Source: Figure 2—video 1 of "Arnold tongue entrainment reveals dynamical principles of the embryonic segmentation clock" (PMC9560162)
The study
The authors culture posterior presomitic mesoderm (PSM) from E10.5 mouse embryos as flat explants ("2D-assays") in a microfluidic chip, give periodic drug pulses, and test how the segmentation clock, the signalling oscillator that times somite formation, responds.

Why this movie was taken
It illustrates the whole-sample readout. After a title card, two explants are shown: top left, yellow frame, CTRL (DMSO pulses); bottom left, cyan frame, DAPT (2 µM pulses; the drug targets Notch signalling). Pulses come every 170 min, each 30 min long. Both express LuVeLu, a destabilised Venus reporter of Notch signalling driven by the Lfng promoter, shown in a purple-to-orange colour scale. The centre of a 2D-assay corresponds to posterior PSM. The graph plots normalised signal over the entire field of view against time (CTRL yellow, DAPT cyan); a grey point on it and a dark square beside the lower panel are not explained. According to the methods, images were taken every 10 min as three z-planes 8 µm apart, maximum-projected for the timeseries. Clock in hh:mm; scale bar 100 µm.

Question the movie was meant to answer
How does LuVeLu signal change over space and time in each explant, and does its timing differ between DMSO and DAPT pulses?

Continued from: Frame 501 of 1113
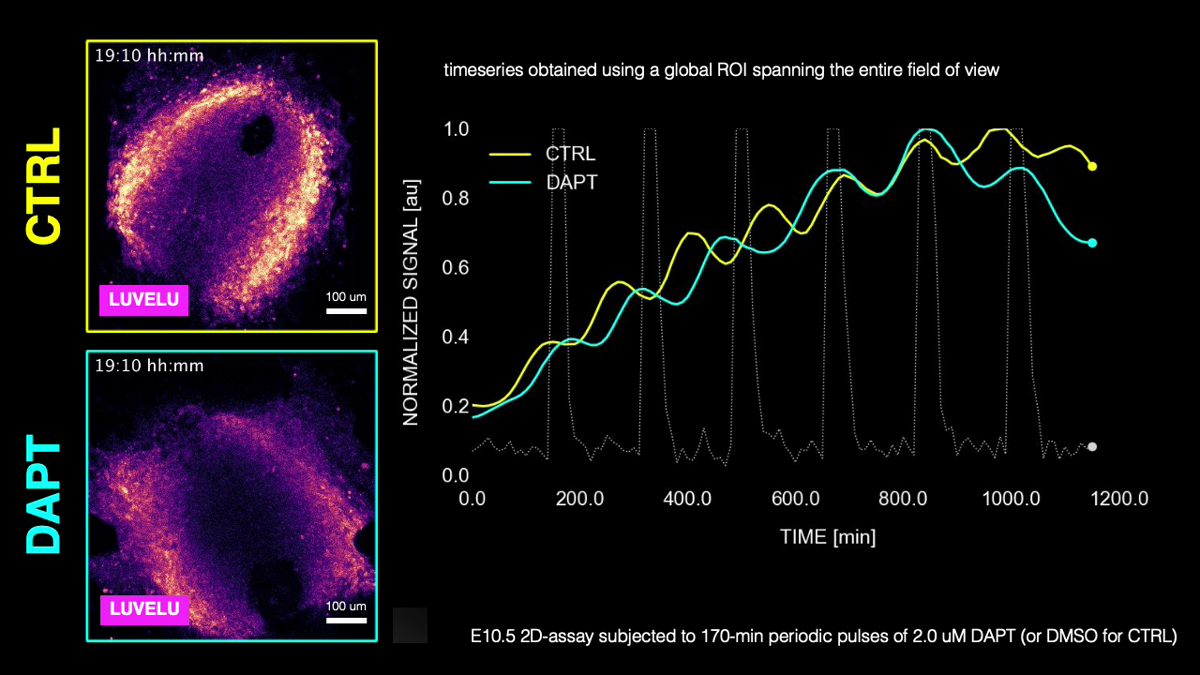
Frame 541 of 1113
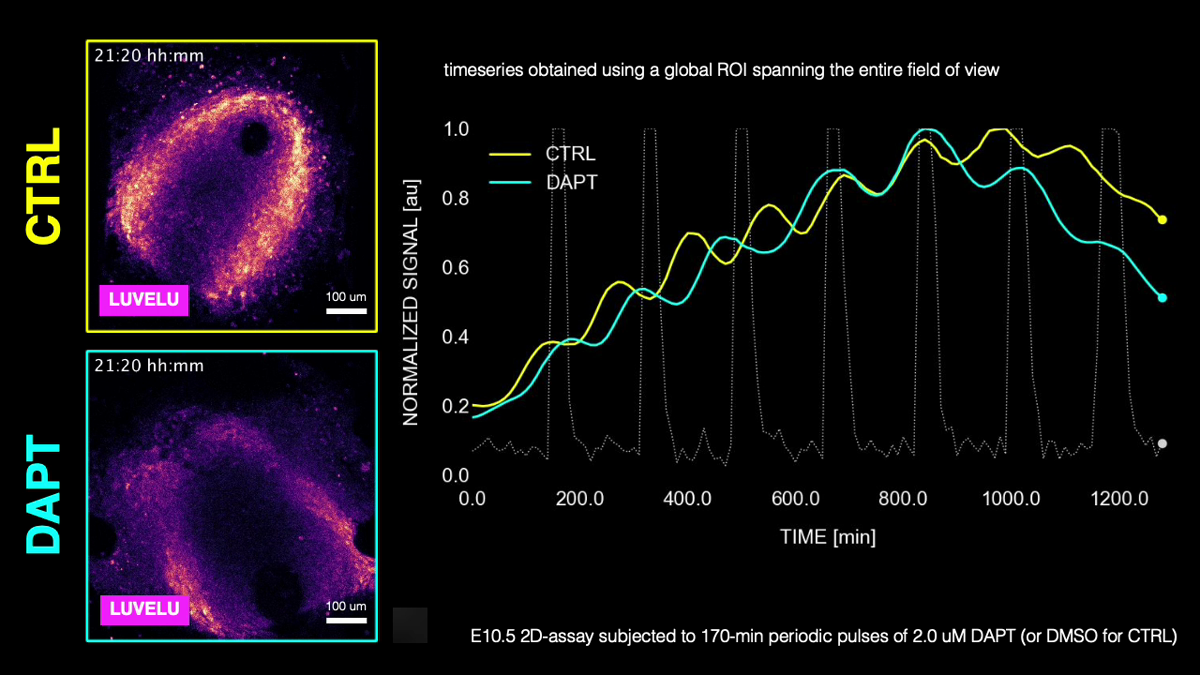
Both clocks keep cycling, but a falling LuVeLu baseline now turns whole-field peaks into shoulders. DAPT LuVeLu holds near 0.67 until about 1180 minutes, then drops to 0.51. The levelling is the next weak Lfng-active phase: in the dark centre, LuVeLu rises from about 1120 minutes and peaks near 1210. That is roughly 190 minutes after the centre's last peak and 40 after the seventh pulse's onset, so DAPT's clock still meets the pulse while active but has slipped a little later again. Control LuVeLu falls from 0.89 to 0.74, slowing near 1220–1250 minutes as its centre brightens weakly, about 140 minutes after its last active phase, as its faster rhythm predicts.

In both explants, the outer zone dims and bright bands now lie further inward, the distance between opposite bands shrinking from about 420 to 340 µm. The control band first broadens, then narrows, while DAPT retains thinner bands beside its dark centre. This favours peripheral cells leaving the oscillating state, probably as they differentiate, so the oscillating PSM shrinks. In other work on flat mouse PSM explants, each wave likewise covers less ground as outer cells differentiate without new growth (PMC4752819), and in the study's Mesp2-GFP movie the flanks of control and DAPT-pulsed explants switch on this segmentation gene. Pulsed Notch inhibition may add to DAPT's steeper loss, since the control declines too.

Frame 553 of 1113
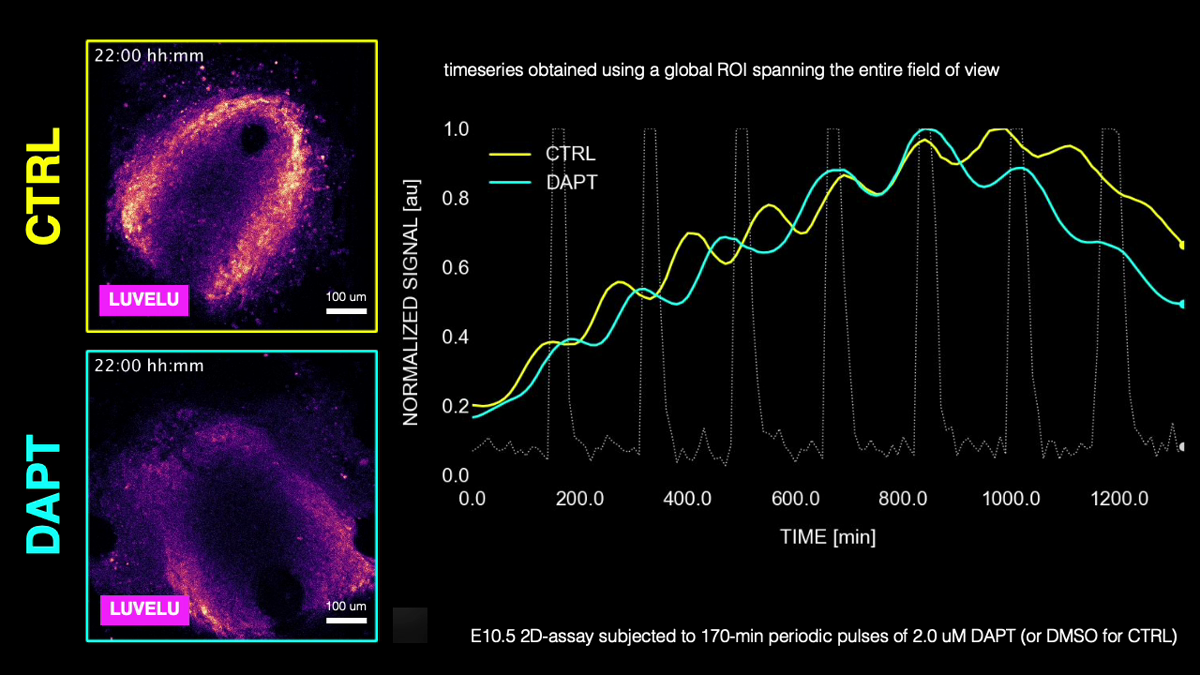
The two clocks are leaving their Lfng-active phases at different points in the cycle. Control LuVeLu falls steadily from 0.74 to 0.67. Its bands narrow as they dim, mainly at their outer side, while their crests stay in place or shift slightly inward, so the oscillating field is still shrinking; a separate outward wave cannot be followed in these 40 minutes. In DAPT, the fall slows and nearly stops at 0.495 while the tissue stays dim. This probably reflects new reporter production starting to balance turnover as the next pulse falls due near 1340 minutes, but no rise is visible yet.

With the slow trend removed, the control's cycles hold at about 140 minutes, whereas DAPT's lengthen from about 140 to 160, 195, 185, 190 and then 175. The control slides about 30 minutes earlier against each successive pulse; DAPT instead creeps later by smaller steps. That favours entrainment, though this is one explant each with imprecise late cycles.

Each trace reaches 1.0, so each is probably scaled to its own maximum; my earlier comparison of starting levels said little about absolute Lfng activity.

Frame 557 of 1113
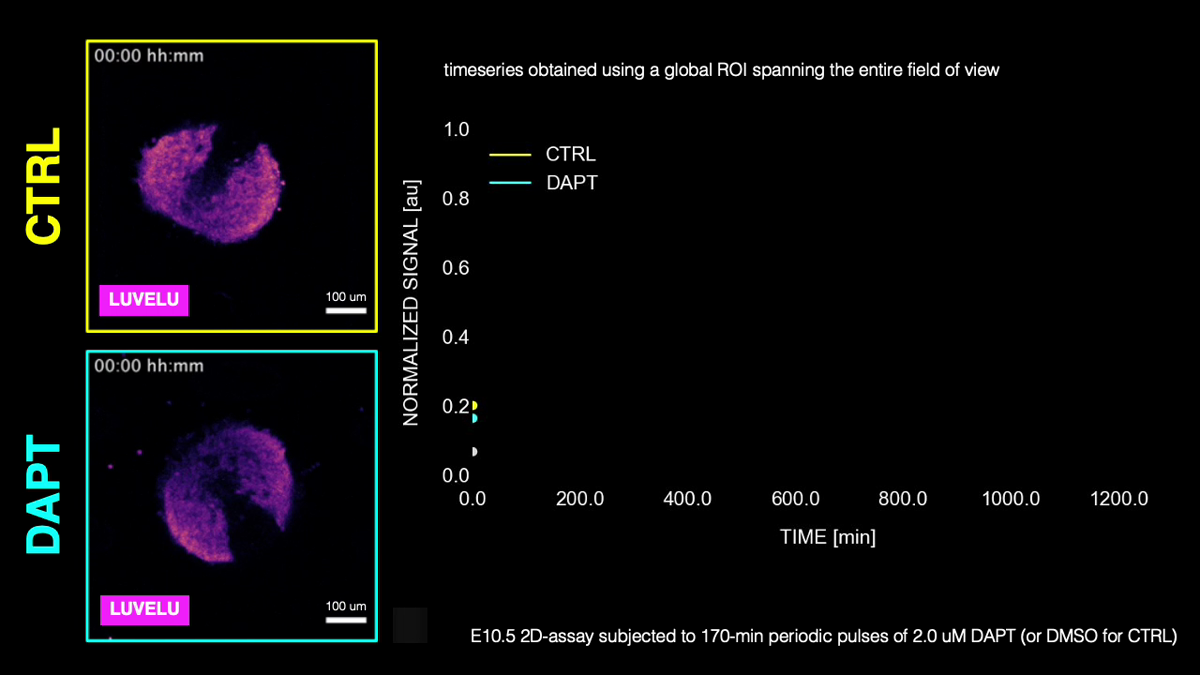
The clock has not reset: the recording ended at about 22 hours, and the movie is replaying the same two explants from time zero, with the same starting levels of about 0.20 and 0.17. The replay adds no new cycles, and the DAPT recovery I was watching for near the next pulse was never recorded.

The return does allow a direct start-to-end comparison. LuVeLu first fills the flanks of a compact control explant about 390 by 310 µm. By the end the tissue is more than 600 µm across and signal is concentrated in a narrow band around a broad dim centre. Cells have therefore spread, and the control's phase profile has steepened, from no more than about 15 minutes between centre and periphery early on to nearly an hour late in the recording, as peripheral cells slowed and left the oscillating state.

The early gap in the control has become a round void enclosed by LuVeLu-positive tissue, and it shrinks from about 120 to 65 µm over the last eight hours. A rigid chip post would not shrink, so this is probably the same non-expressing tissue, or a space within it, being closed in by PSM cells. DAPT keeps a larger void at its own gap, about 160–180 µm across.

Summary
Posterior PSM cells each run a genetic oscillator. Notch signals from neighbours activate Lfng and Hes7, Hes7 shuts them off again, and rapid turnover restarts the cycle. LuVeLu reports the Lfng part.

Over about 22 hours, the control rose and fell roughly every 140 minutes, with peaks near 150, 275, 405, 555, 690, 840, 980 and 1110 minutes and a shoulder near 1220–1250. DAPT peaked near 185, 315, 470, 680, 845 and 1015, with a shoulder near 1170–1200. It started about 40 minutes behind, before any marked pulse, lagged into antiphase by about 9 hours, then fell a full cycle behind, so both peaked together near 14 hours before separating.

LuVeLu was dimmer centrally and brighter in two flanks, but the whole tissue cycled nearly in step at first. In the control the rim then fell behind the centre, by about 40 minutes at mid-recording and nearly an hour late, giving outward phase waves; in DAPT the flanks trailed by only 10–20 minutes until late. The explants spread as the pooled signal rose. It then declined from about 14 hours in DAPT and later in the control, while the bands moved inward, probably as outer cells left the oscillating state. The movie then replayed.

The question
The movie answers this partly. Spatially, both explants cycle around a dim centre, with flanking bands that narrow and move inward late (frames 229, 401, 501). Timing clearly differs between these two explants. The control averages about 140 minutes per cycle and slides past the pulses. DAPT's last whole-field peaks are about 170 minutes apart, 15–20 minutes after pulse onset; with the slow trend removed, its later cycles are about 175–195 minutes and its phase at the pulse creeps later by small steps. The antiphase near frame 337, the reunion by frame 401 and the separation by frame 501 show the difference best.

DAPT pulses therefore go with a longer cycle, close to but perhaps slightly slower than the pulses, which favours entrainment without showing a tight lock. Another DAPT-pulsed explant in the study's movies lengthens its cycle in a similar way. It remains provisional, with one explant each here, pooled signals, drifting baselines, a last whole-field peak that is only a shoulder, and no release from pulsing.

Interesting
1. DAPT's cycle length varies as pulses accumulate: about 140, 160, 195, 185, 190 and 175 minutes with the trend removed. The longest follows a pulse landing about 20 minutes after a peak. Notch loss may delay the clock by an amount that depends on phase. Confidence is low to moderate. Single pulses given at many phases would measure this response.

2. The centre-to-edge delay is smaller under DAPT pulses than in the control for most of the recording. A shared rhythmic input may pull inner and outer cells together, but the explants also differ in spreading and starting phase. Confidence is moderate for the measurement here, low for the mechanism. Single-cell reporter tracking in several explants could compare synchrony and phase gradients with DMSO and with continuous DAPT.

3. DAPT's signal falls earlier and further, to about 0.5 of its probable own maximum against 0.67 in the control, with the loss mainly in the outer bands. Repeated inhibition may lower Lfng output or hasten exit from oscillation, but thinning, bleaching and explant differences could contribute. Confidence is low. Replicates with a constitutive nuclear marker and late staining for Tbx6 and Mesp2 would help separate these.

